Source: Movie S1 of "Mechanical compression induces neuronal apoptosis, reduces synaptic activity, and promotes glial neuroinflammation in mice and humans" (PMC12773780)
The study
The authors apply compressive stress, at a level measured around glioblastoma tumours, to cultured human neurons and glia and to mouse cortex, and examine how the cells respond.

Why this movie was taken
It compares calcium signals in two cultures of human excitatory neurons (line iN #1, made from iPSCs with Ngn2), grown with mouse glia on transwell inserts for 60 days. Left, "iN #1 Ctrl": uncompressed, agarose cushion only. Right, "iN #1 Comp": 0.14 kPa for 24 h from day 59; the weight was removed before imaging. The calcium sensor is GCaMP8m (brighter when calcium rises); neurons for live imaging also received nuclear GFP. Colours are a heat map of fluorescence intensity, warmer meaning brighter; whether both panels share one colour scale is not stated. Widefield epifluorescence, 10x objective, room temperature, one frame per 50 ms for 2 min. The printed clock (last reading about 88:11:40 s) does not fit 2 min, so playback timing is uncertain. Scale bars 100 µm.

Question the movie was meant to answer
Does spontaneous calcium activity, in single neurons and across the field, differ between compressed and uncompressed cultures, and if so how?

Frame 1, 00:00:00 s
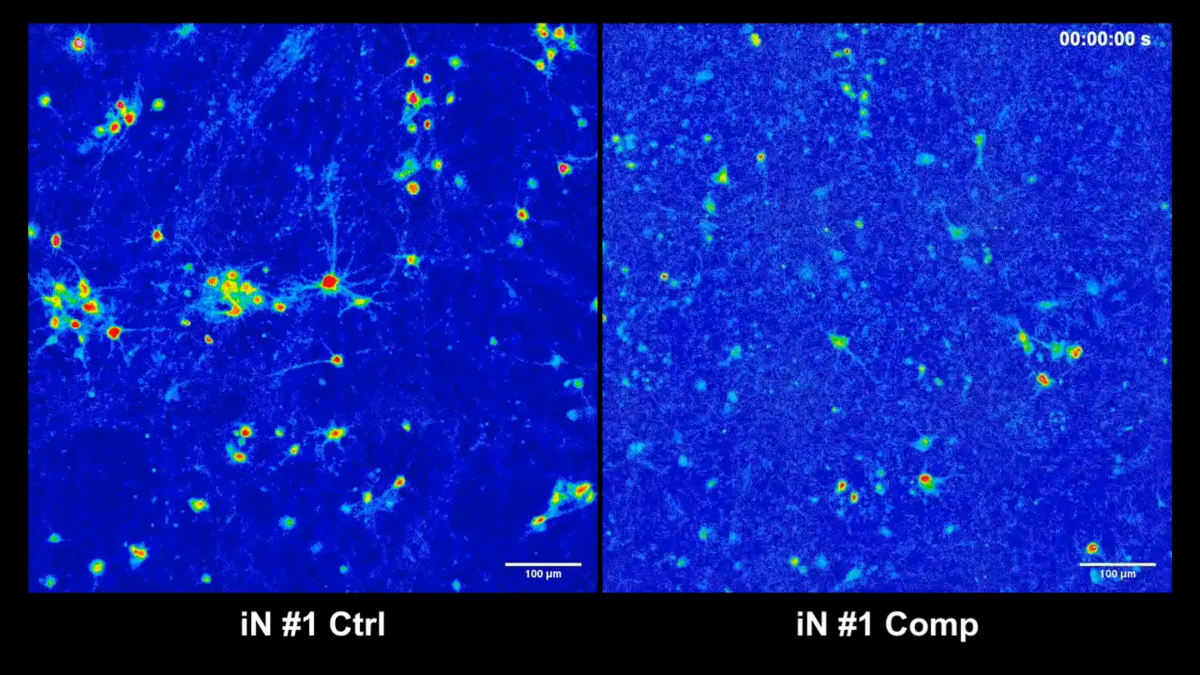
Both cultures are networks of human excitatory neurons resting on mouse glia, and this single frame gives their starting calcium state, not yet their activity. Ngn2-induced neurons are glutamatergic. When one fires, voltage-gated channels, with NMDA receptors at active synapses, admit calcium that GCaMP8m reports within tens of milliseconds; pumps and exchangers then clear it. In other mature cultures, recurrent excitation gathers such spikes into network-wide bursts, while glia take up glutamate and buffer potassium. The movie asks whether a day of 0.14 kPa compression leaves a lasting change in this firing, since the weight is already off.

In the control, many somata are bright, some grouped in clusters, and one large neuron extends several branching processes, with fine neurites linking it toward a neighbouring cluster. The compressed culture shows fewer bright somata and shorter or fainter visible processes, against a grainier background. That could mean lost or retracted neurons, lower resting calcium or weaker sensor expression, but the grain suggests a dimmer signal stretched in display, so brightness cannot be compared safely between panels. Nuclear GFP probably also adds a steady signal to many somata, so a bright cell need not be firing. Only changes over time within each cell can show that.

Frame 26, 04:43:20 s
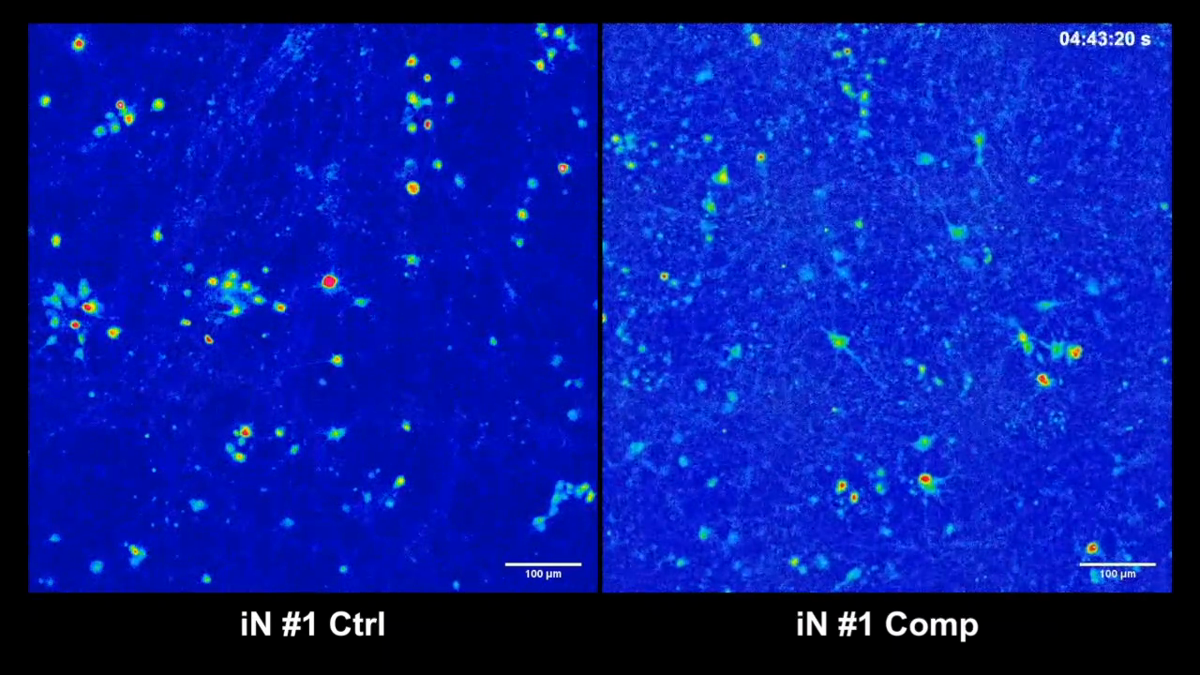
The control neurons are firing together: calcium stays high across the field at first, dips, partly recovers, then falls to its lowest level yet. Clusters, isolated somata and the large neuron's branches rise and fall in step. This fits a network burst held up by recurrent glutamatergic excitation, with a second, weaker round before extrusion and uptake into stores win, probably helped by synaptic depression and afterhyperpolarization. The recovery argues against bleaching alone. Neurites fade and reappear without moving, so they lost calcium signal rather than retracted. Bright somatic cores that outlast the fading cytoplasm are probably partly nuclear GFP.

Compressed neurons show no matching wave. Most somata hold steady, and only a few cells and their processes become slightly clearer late on, too weakly to call firing. One quiet interval could simply be a gap between bursts.

The opening control frame therefore caught active neurons, so its richer neurites partly reflected calcium rather than structure.

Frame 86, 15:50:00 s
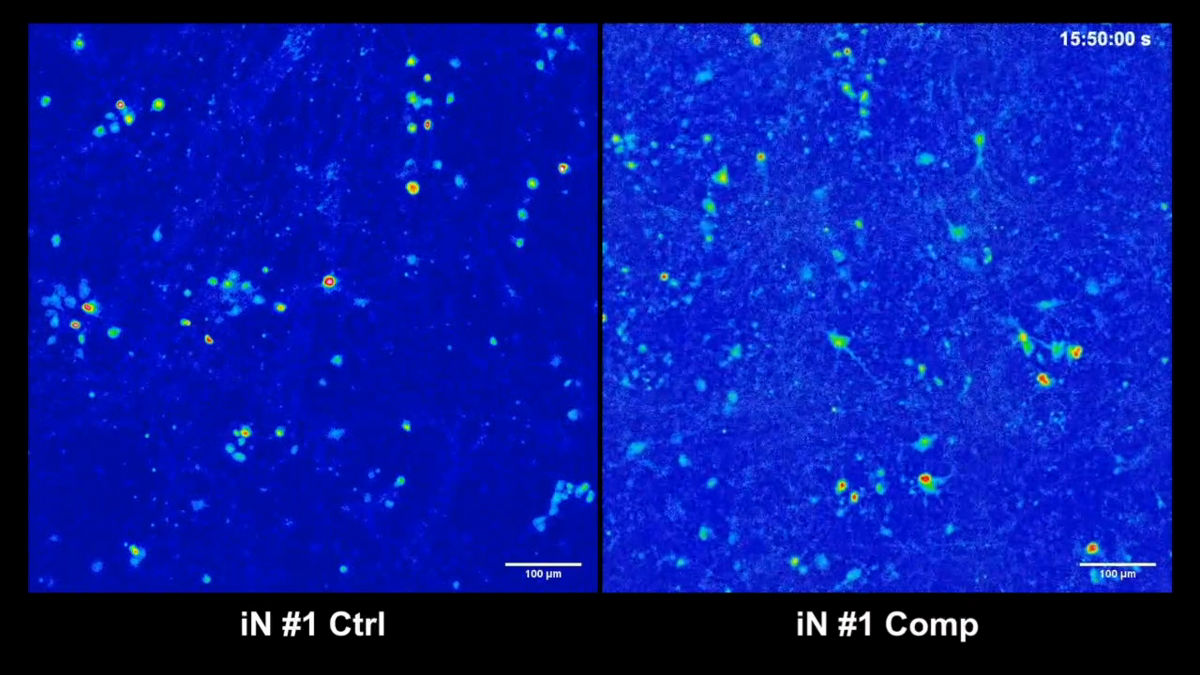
The control network is between bursts: its neurons keep clearing calcium, and no new shared wave starts. Somata in the central cluster, the isolated cells and the halo around the large neuron dim together, faster at first and then slowly toward a floor, so the earlier low was not yet baseline. Such a decay fits pumps and exchangers removing calcium after firing stops. Several cores stay bright throughout, which argues against bleaching as the main cause and fits steady nuclear GFP.

One control neuron near the right edge then brightens sharply and fades gradually. About 1 s later, if the clock scales evenly, another toward the upper right rises in two steps. Both probably spiked without recruiting the network, perhaps because synapses were still depressed or their connections too weak.

Compressed neurons show no field-wide wave, but they are not silent. One soma above the central neuron and another about 200 µm away toward the upper right gain calcium in the same step. The second flashes again about 1 s later while the first is still high, and both then clear over several seconds. Shared timing suggests a synaptic link or common input, though one coincidence could be chance. Most neighbours stay level, so this small event failed to recruit the network. With the control also between bursts, the interval cannot show that compression abolished synchrony.

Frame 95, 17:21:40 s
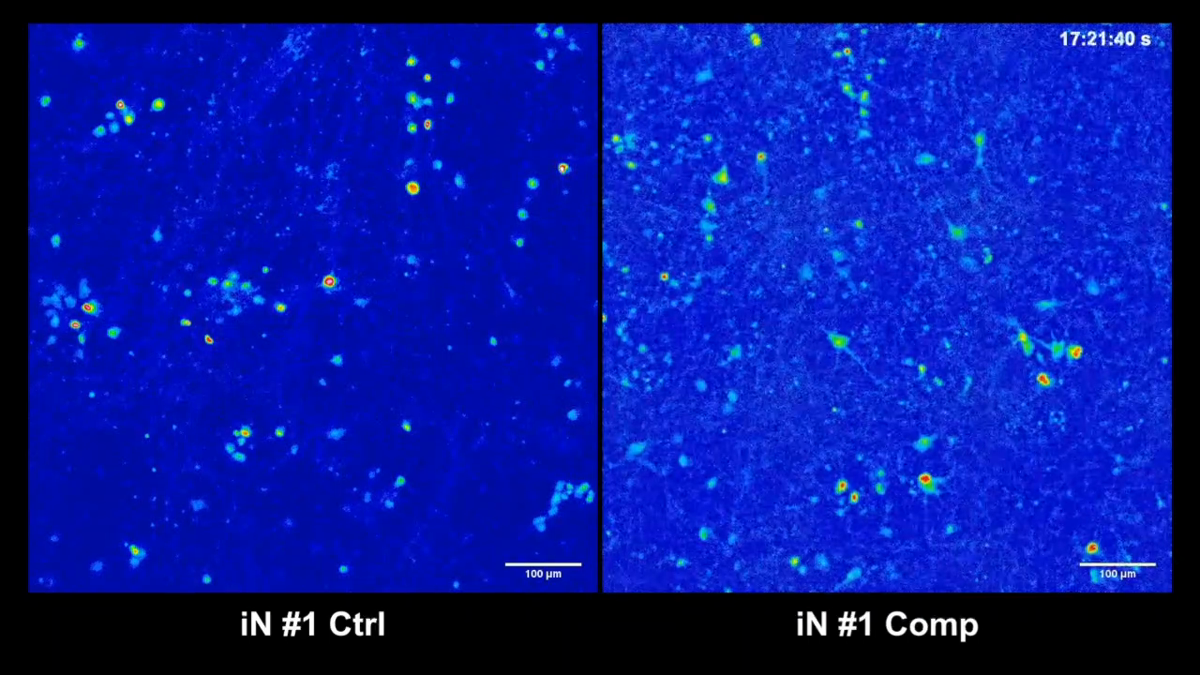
Both networks stay quiet: no wave recruits neurons across either field. Control clusters and isolated somata hold near the floor they reached after the burst, so most of the calcium clearance appears finished. What signal remains is probably resting calcium plus steady nuclear GFP. The two control neurons that had fired on their own, near the right edge and toward the upper right, dim a little further. Their slower approach to the floor reflects their later spikes, not a new event.

Compressed neurons also hold steady, with no soma or process rising clearly above the grain. The two that had fired together are back near their resting level, so their calcium transients were fully reversible. Several compressed neurons still have visible processes, so the day of compression did not strip them all of neurites.

The control's silence shows that healthy networks also pause, so the compressed culture's quiet here tells us little about its capacity to burst.

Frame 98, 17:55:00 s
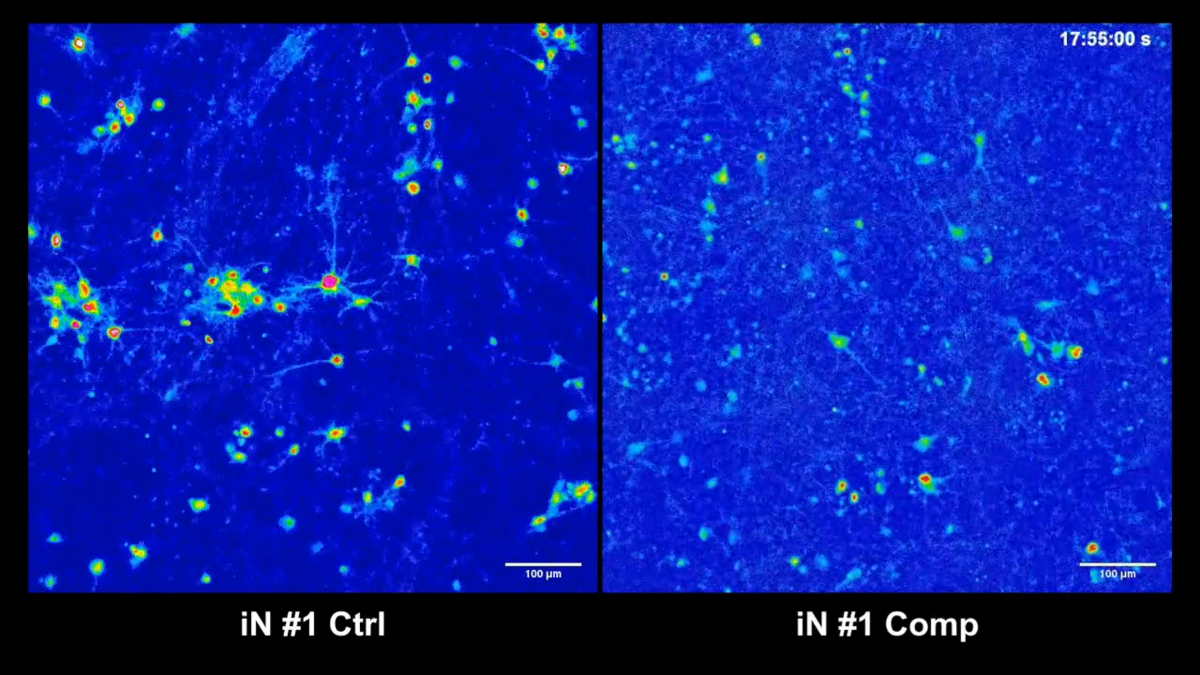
The control network has fired a new burst. Central and left-hand clusters, isolated somata and the large neuron with its branches all gain calcium within the first step, then climb further as the upper-left and lower-right groups brighten more strongly. This rise is much faster than the earlier decay, as expected when recurrent glutamatergic excitation recruits neurons quickly and calcium is then cleared slowly. No clear front crosses the field. The later groups may have been recruited later or simply crossed visible brightness later. The preceding silence probably let synapses and excitability recover.

Neurites of the large neuron reappear in their former positions, confirming that they had dimmed, not retracted. A few compact bright bodies barely change, so they are probably dominated by nuclear GFP or are inactive cells.

Compressed somata and processes stay level. The two cultures are separate, so their bursts need not coincide, but a repeated control burst with no compressed counterpart strengthens the case for suppressed network activity.

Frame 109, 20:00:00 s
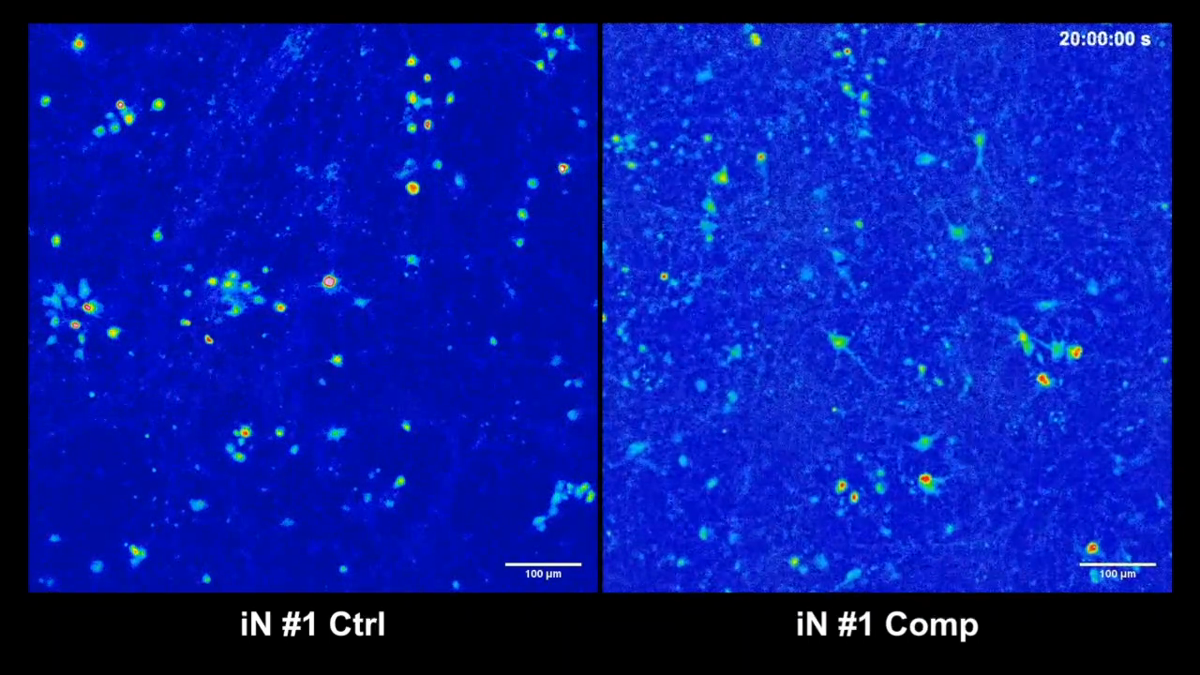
The control burst has ended, and its neurons are clearing calcium together, with no second round this time. Clusters, isolated somata and the large neuron dim in step, steeply at first and then gradually, so shared firing probably stopped or dropped sharply soon after the peak. If the clock scales evenly to the 2 min recording, the central cluster loses half its rise in about 1.3 s, yet about a fifth still remains almost 3 s after the peak. That is longer than GCaMP8m's own off-rate would explain, and suggests slow extrusion or some trailing spikes.

Fine neurites vanish while their somata still glow. Their high surface-to-volume ratio should speed clearance, but a thin process also drops below visibility sooner. Compact bodies in the left cluster and the large neuron's core stay bright as the surrounding cytoplasm fades, again fitting steady nuclear GFP.

Compressed neurons and their visible processes stay essentially level throughout, so the control has completed another burst cycle without a detectable compressed counterpart.

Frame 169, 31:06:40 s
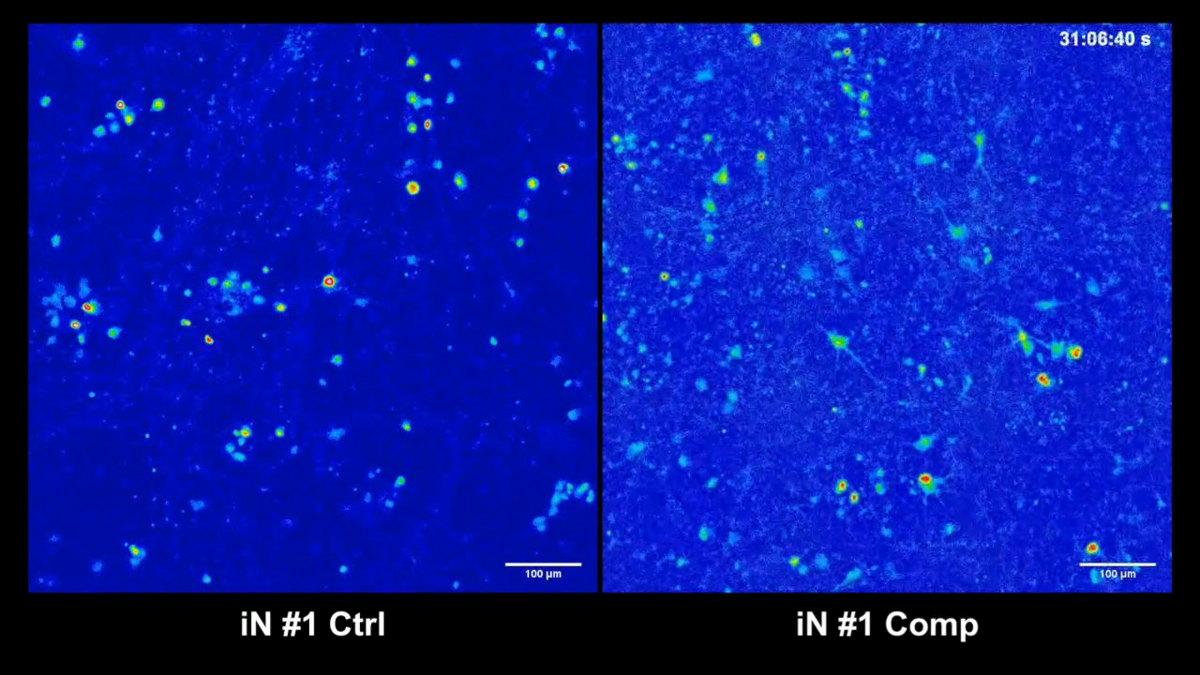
The control neurons are still clearing calcium from the last burst before settling into another pause. Clusters, isolated somata and the cytoplasm around the large neuron dim together, mostly early on. Slow extrusion probably sets this tail, though fading trailing spikes could contribute. Late in the pause, the neuron near the right edge brightens sharply again and another toward the upper right more modestly, while most neighbours stay dim. Local firing therefore resumes without recruiting the network.

In the compressed culture, two neurons give separate transients. One soma in the right-hand cluster brightens briefly at the start. About 2.5 s later, if the clock scales evenly, the soma above the central neuron rises and clears over several seconds, as it did before, but this time the upper-right cell that had fired with it stays level. A repeat in the same soma makes spiking more likely, and the loss of its earlier partner suggests that any link between them is weak or unreliable. Compression has thus not silenced every cell; weakened recruitment or lower excitability could explain the missing network bursts.

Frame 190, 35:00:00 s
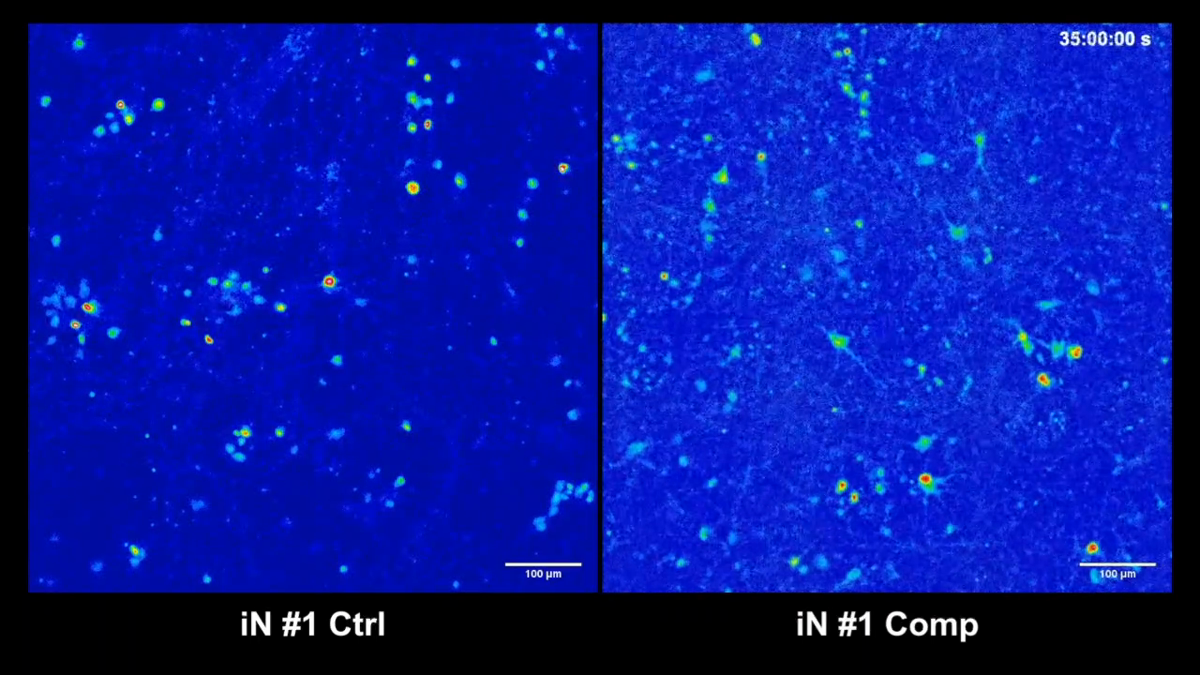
The control network stays in its pause: no shared calcium rise begins, and clusters and isolated somata hold near their floor. The neuron near the right edge that fired alone dims over several steps, probably clearing calcium after a spike or short burst that failed to recruit the network. A second neuron toward the upper right behaves differently: its calcium rises slightly further, stays raised for about 3 s if the clock scales evenly, then falls in part. It probably kept spiking on its own during that time, again without drawing in the clusters.

The control has gone about 20 s since its last burst, roughly as long as its previous pause. Slow recovery of synapses and excitability could set such a gap.

Compressed neurons hold level, including the central neuron and its processes, and the brief transients seen earlier are not repeated. With the control also quiet, this interval adds no new evidence of a difference in synchrony.

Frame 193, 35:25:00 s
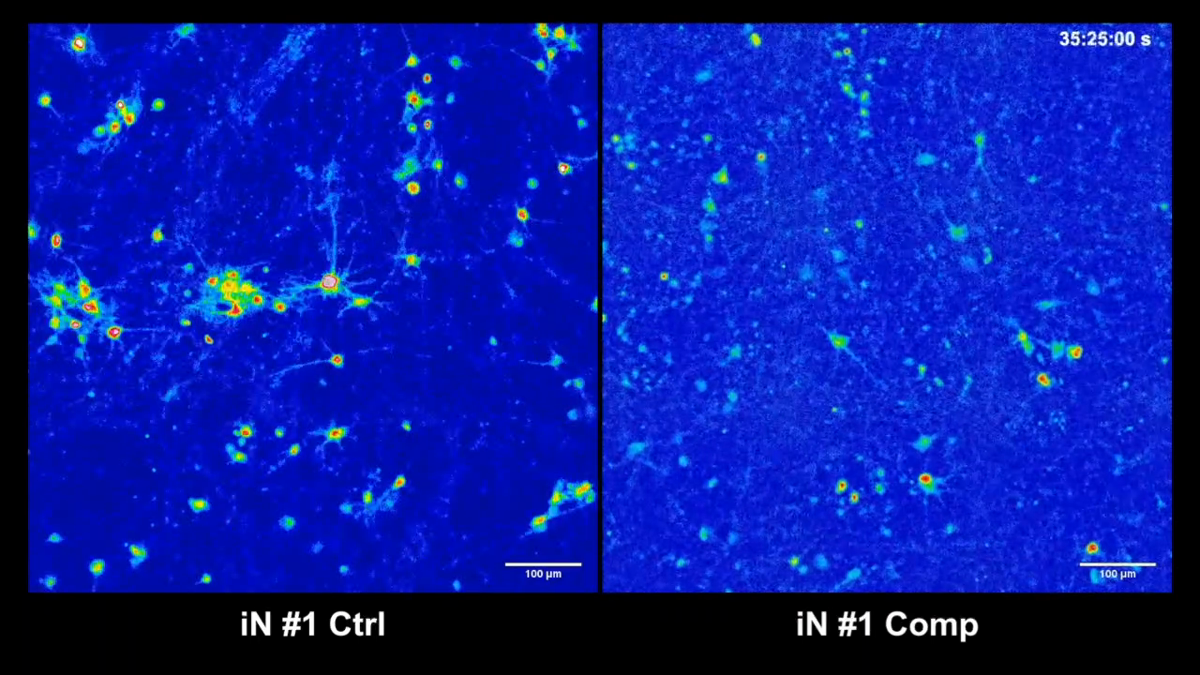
The control network has fired a third burst, ending its pause. Somata and neurites in the left and central clusters and the large neuron gain calcium first. The upper-left group barely responds at that point, then joins as most of the field climbs further. The large neuron's branches are lit from the first step, but its core already sits at the top of the display range, so the core's own time course cannot be read. The previous burst also brightened this central region first, which makes a repeatable recruitment order more likely, perhaps because its dense connections or excitable cells ignite the network. Differences in sensor level could still shift apparent onset.

If the clock scales evenly, the rise takes under 0.6 s and comes about 24 s after the last onset. Fast glutamatergic recruitment followed by slow recovery probably sets this rhythm.

Compressed somata and processes stay level, so a second complete control cycle has passed without a compressed network burst. Sparse connections, weaker synapses or lower excitability could each explain that.

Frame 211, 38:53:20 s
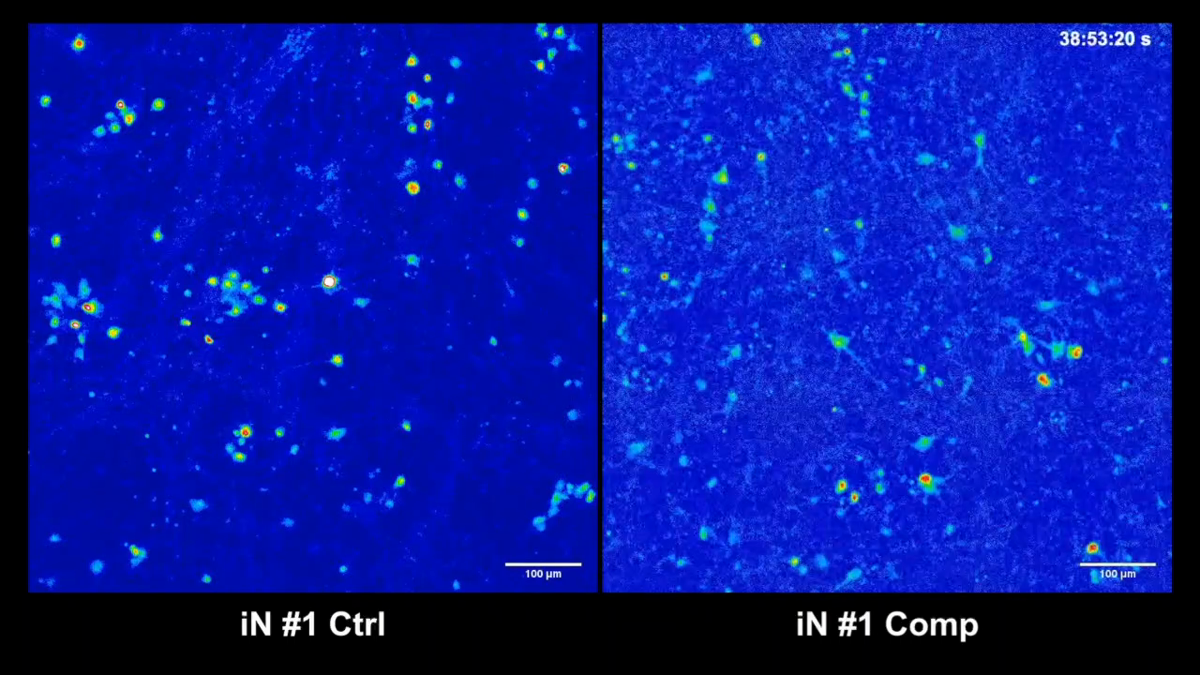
The control network holds its third burst briefly, then stops firing together and clears its calcium. The upper-left group brightens slightly further at first, consistent with its late recruitment, while other clusters and branches stay near peak. If the clock scales evenly, this plateau lasts about 1.7 s, so trailing recurrent spikes probably balance calcium clearance until synaptic depression and afterhyperpolarization win. Clusters and the large neuron's branches then dim together, fastest soon after the plateau. About 4.7 s after the peak, the central and left clusters still keep roughly a quarter to a third of their rise, so clearance is far from finished.

A faint patch beyond the large neuron's ascending process outlasts the process itself. It was already visible before the burst and brightened with it, so it is probably sensor-rich neurites or glia with a steady signal plus a calcium rise. The large neuron's core stays at the top of the display range while its branches fade, so clipping hides its decay.

Compressed somata and processes stay level, with no delayed network burst following this control cycle.

